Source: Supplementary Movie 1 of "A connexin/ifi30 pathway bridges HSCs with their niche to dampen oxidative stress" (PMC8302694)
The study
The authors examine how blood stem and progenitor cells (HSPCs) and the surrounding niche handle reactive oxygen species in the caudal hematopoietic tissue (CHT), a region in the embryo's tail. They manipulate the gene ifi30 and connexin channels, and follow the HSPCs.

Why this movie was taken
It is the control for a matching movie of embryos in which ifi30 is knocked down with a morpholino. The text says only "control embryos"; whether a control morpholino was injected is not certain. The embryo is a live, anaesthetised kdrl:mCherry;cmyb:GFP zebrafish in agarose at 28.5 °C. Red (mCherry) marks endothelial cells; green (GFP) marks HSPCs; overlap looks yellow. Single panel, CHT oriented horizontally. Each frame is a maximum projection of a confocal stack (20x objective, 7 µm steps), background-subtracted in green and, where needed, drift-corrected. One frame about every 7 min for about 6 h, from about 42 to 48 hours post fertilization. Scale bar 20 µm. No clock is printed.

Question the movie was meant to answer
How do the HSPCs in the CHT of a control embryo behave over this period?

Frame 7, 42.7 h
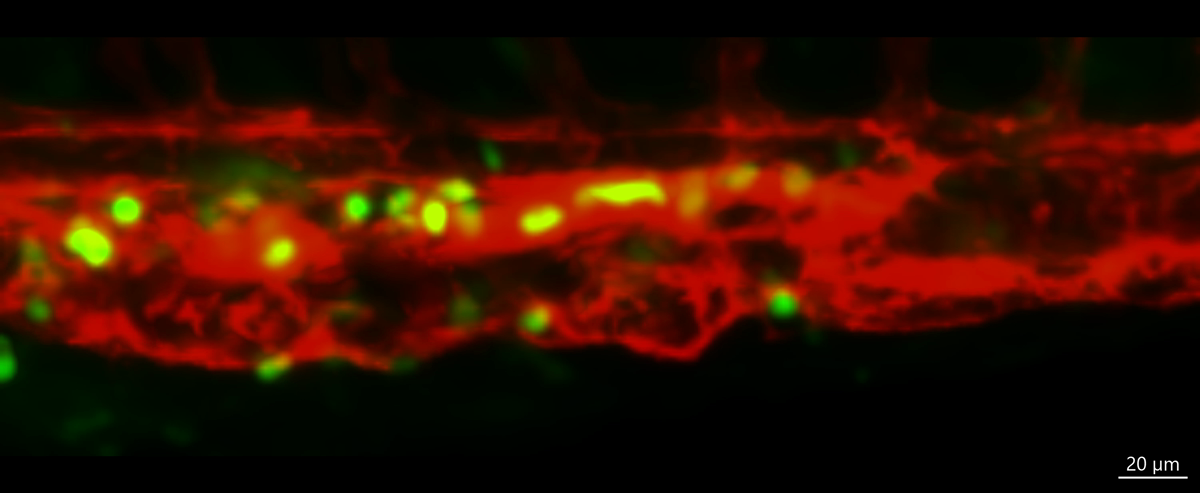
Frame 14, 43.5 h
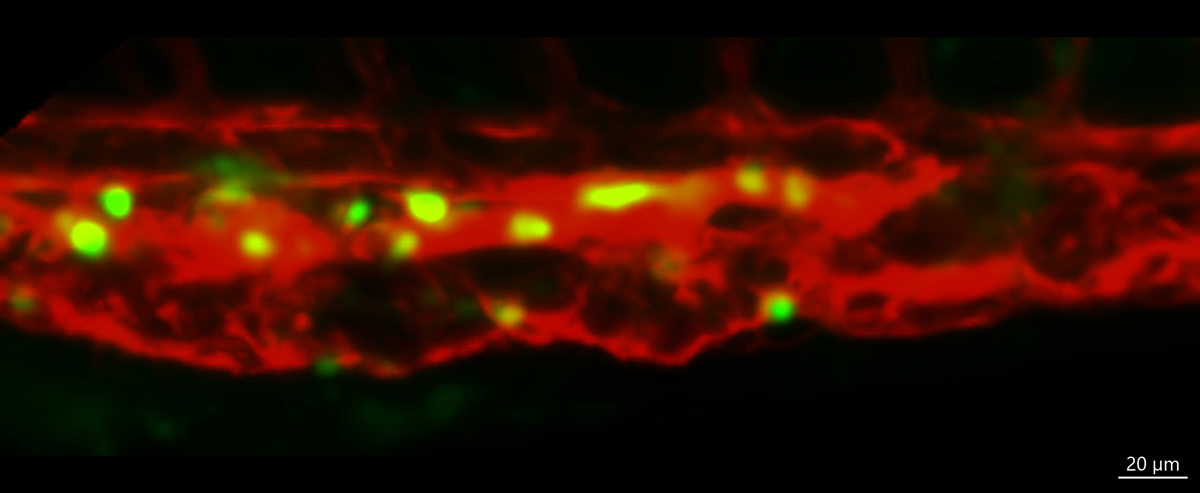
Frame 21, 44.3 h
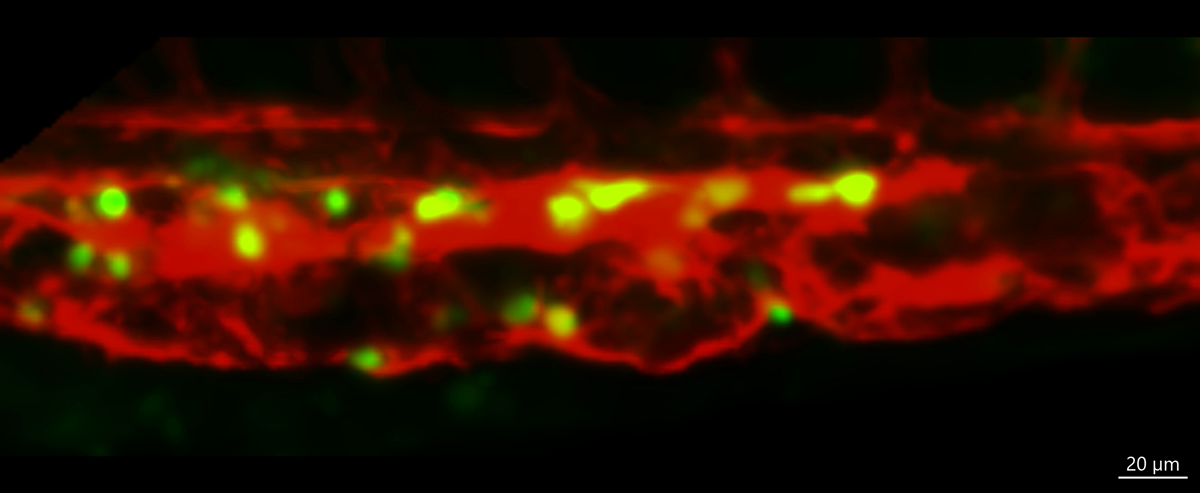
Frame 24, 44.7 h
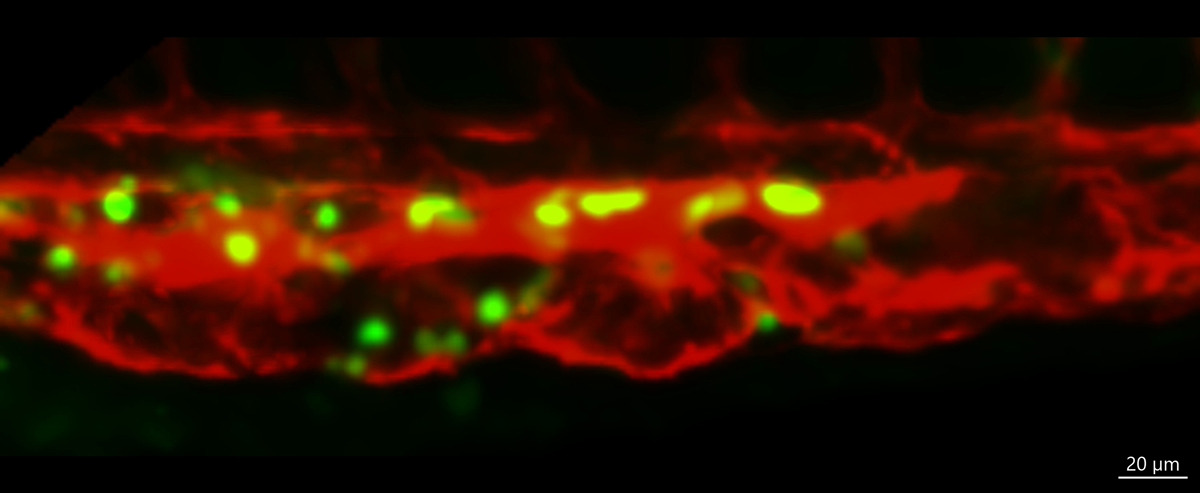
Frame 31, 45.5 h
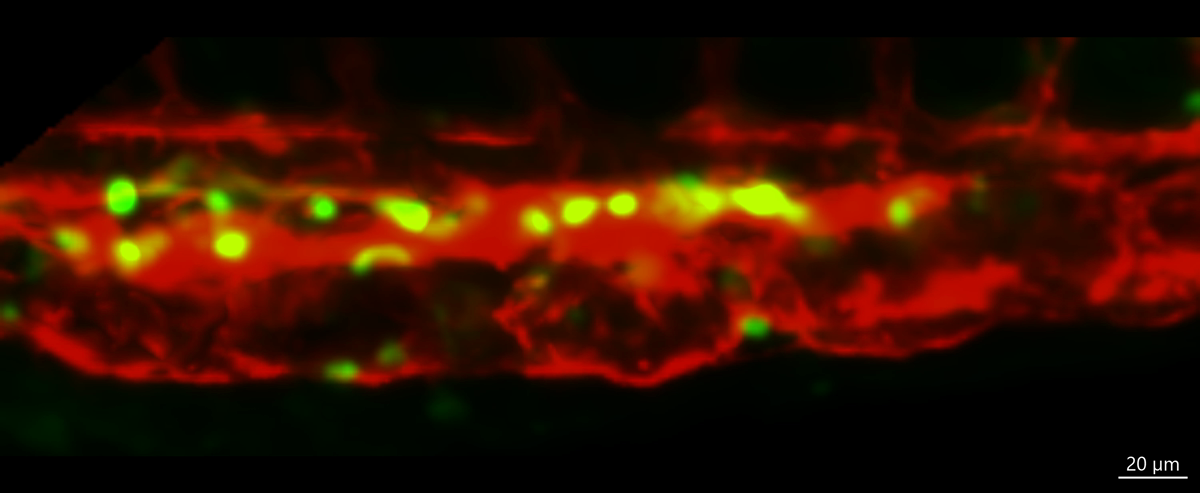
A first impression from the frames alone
A large HSPC appears in the artery beside an artery-to-plexus endothelial strand, is next seen in the plexus, and the strand then looks beaded. Frames: at 43.8 h the large GFP cell lies in the artery next to an mCherry strand running toward the plexus tip. At 44.0 h a similar cell is at the plexus edge, and by 44.2 h one is inside the dorsal plexus. From 44.2 to 44.9 h the strand, continuous at about 42.5-43.6 h, shows round mCherry beads and breaks. The notes describe the arrival but not this strand. Inference: the cell may have used or forced a local shortcut, either a small artery-to-vein connection or passage through endothelium, instead of arriving through distant channels. The beading could be damage, retraction or pruning. Alternatives are two different cells in the blood, coincidental pruning, or a change of imaging depth.

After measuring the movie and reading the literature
Vessel strand remodels; passing cell probably incidental
In one embryo a large blood stem cell passes a thin vessel strand that beads soon afterwards, but the strand was already forming and thinning before the cell came, and the cell is next seen on the vein side of the network, so a link is unlikely though not excluded.

First, what cannot be tested: whether cell and strand share a depth, whether the strand has a lumen, and the cell's path between frames seven minutes apart. Nor can one event show cause.

While blood stem cells settle in the vein network of the zebrafish tail, the vessels around them are still being rewired. The first reader linked the two: a large stem cell appeared in the artery beside a thin endothelial strand, was next seen at the vein network, and the strand then looked beaded.

The cell sequence is real. At frame 17 a large bright cell touches the strand in projection; at frame 18 one like it lies at the lower edge of the network's tip; at frame 19 it is dumbbell-shaped; at frame 20 it lies within the network. Size and brightness favour one cell without proving it.

The route does not favour the strand. At frames 18-19 the cell is below the network, pushing a process up into it, on the side away from the strand. After frame 17 the strand carries no green signal in 12 of 12 measured frames. Travel from artery to vein lumen and entry from below fits better; it is inferred.

The strand's history gives mixed evidence. A red bridging measure rises at frames 5-7 to 154, falls to 106 by frame 14 and recovers to 132 at frames 17-18; from 21-26 it averages 86. Against my reading, its three largest falls begin at frames 19-21, just after the cell. For it, the decline before the cell, extended forward, predicts 92. The beads at frames 20-24 are visible by eye, but my automatic count did not detect them. The strand persists to the end, thinner and more upright.

Strands also remodel without such a cell. In 1 of 1 comparable movie, Movie 2, one assembles and fragments at a vessel root with no green cell against it. That embryo lacks ifi30 activity, which itself affects vessel sprouting, so it is an imperfect control.

The strand sits at the root of an intersegmental vessel and later sends a faint branch up to it. In the trunk, vein sprouts regularly form temporary three-way connections there, and one arm then disconnects. I infer, without a vein label, that this is a tail example.

The paper plots only cell counts from this movie; no opened figure shows the strand. I read this as ordinary remodelling coinciding with an arrival, at about 75%, and leave 10% for a link that would be new.

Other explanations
1. Shortcut through the strand (about 7%). For: overlap at frame 17, tip next. Against: no GFP on the strand at frame 18; next position is below the plexus; apparent strand width about 15-25 px at most levels, blur included, against a cell about 35 px across. A 7 min gap cannot exclude it.
2. The cell injured the strand or hastened its thinning (about 12%). For: the largest falls start at frames 19-21. Against: strand intact by eye at 18-19; thinning began earlier; falls of 25.5 and 30.5 also occur in the two neighbouring windows at other times. One event.
3. Two different cells (about 25%, compatible with independence). For: 7 min gaps and flow. Against: size uncommon, GFP similar.
4. Beads are projection effects, or red debris or a phagocyte crossing the strand (about 20%, compatible). For: 7 µm steps, maximum projection, a red bead off the strand line at frame 20. Against: no global focus step; shapes change over several frames.

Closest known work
Nearest: PMC6737902 (opened, passages): in most trunk segments secondary sprouts fuse with the primary ISV into transient artery-ISV-vein connections, after which one arm regresses or disconnects, sometimes leaving a thin membrane connection. Same: a strand at an ISV root joined to the venous side that thins with time. Differs: trunk not tail, arterial/venous labels, no HSPC in the passages read. What is left as new is only the single coincidence with a passing HSPC.
PMC6294260 (opened, passages): flow and migration drive ISV remodelling; no HSPC in those passages.
PMC9325957 (opened, passages): Ifi30 knockdown impairs caudal vein plexus sprouting and slightly affects ISVs; a caution for Movie 2.
PMC3795766, PMC8318303 (abstract openings only): vessel pruning by endothelial rearrangement.
PMC10706262 (abstract opening only): transluminal pillars in the caudal vein plexus, another possible identity.
PMC8302694 (source, opened): counts only.

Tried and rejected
Blob count as a beading score: failed to separate visibly beaded frames, not used. Global focus or brightness change: none at frames 19-21; the step at frame 41 is much later. Neighbouring windows: x 700-790 peaked at 122 at frame 8 and its largest fall was 25.5; x 780-850 rose to 98 at frame 41 and fell by 30.5; the target strand's 34.5 is the largest of the three, so the site is not wholly ordinary. GFP cells at the plexus edge confuse the first window. The x 530-640 window stayed at 38-66, so strong strands are not at every ISV. Movies 9 and 10: anatomy not comparable.

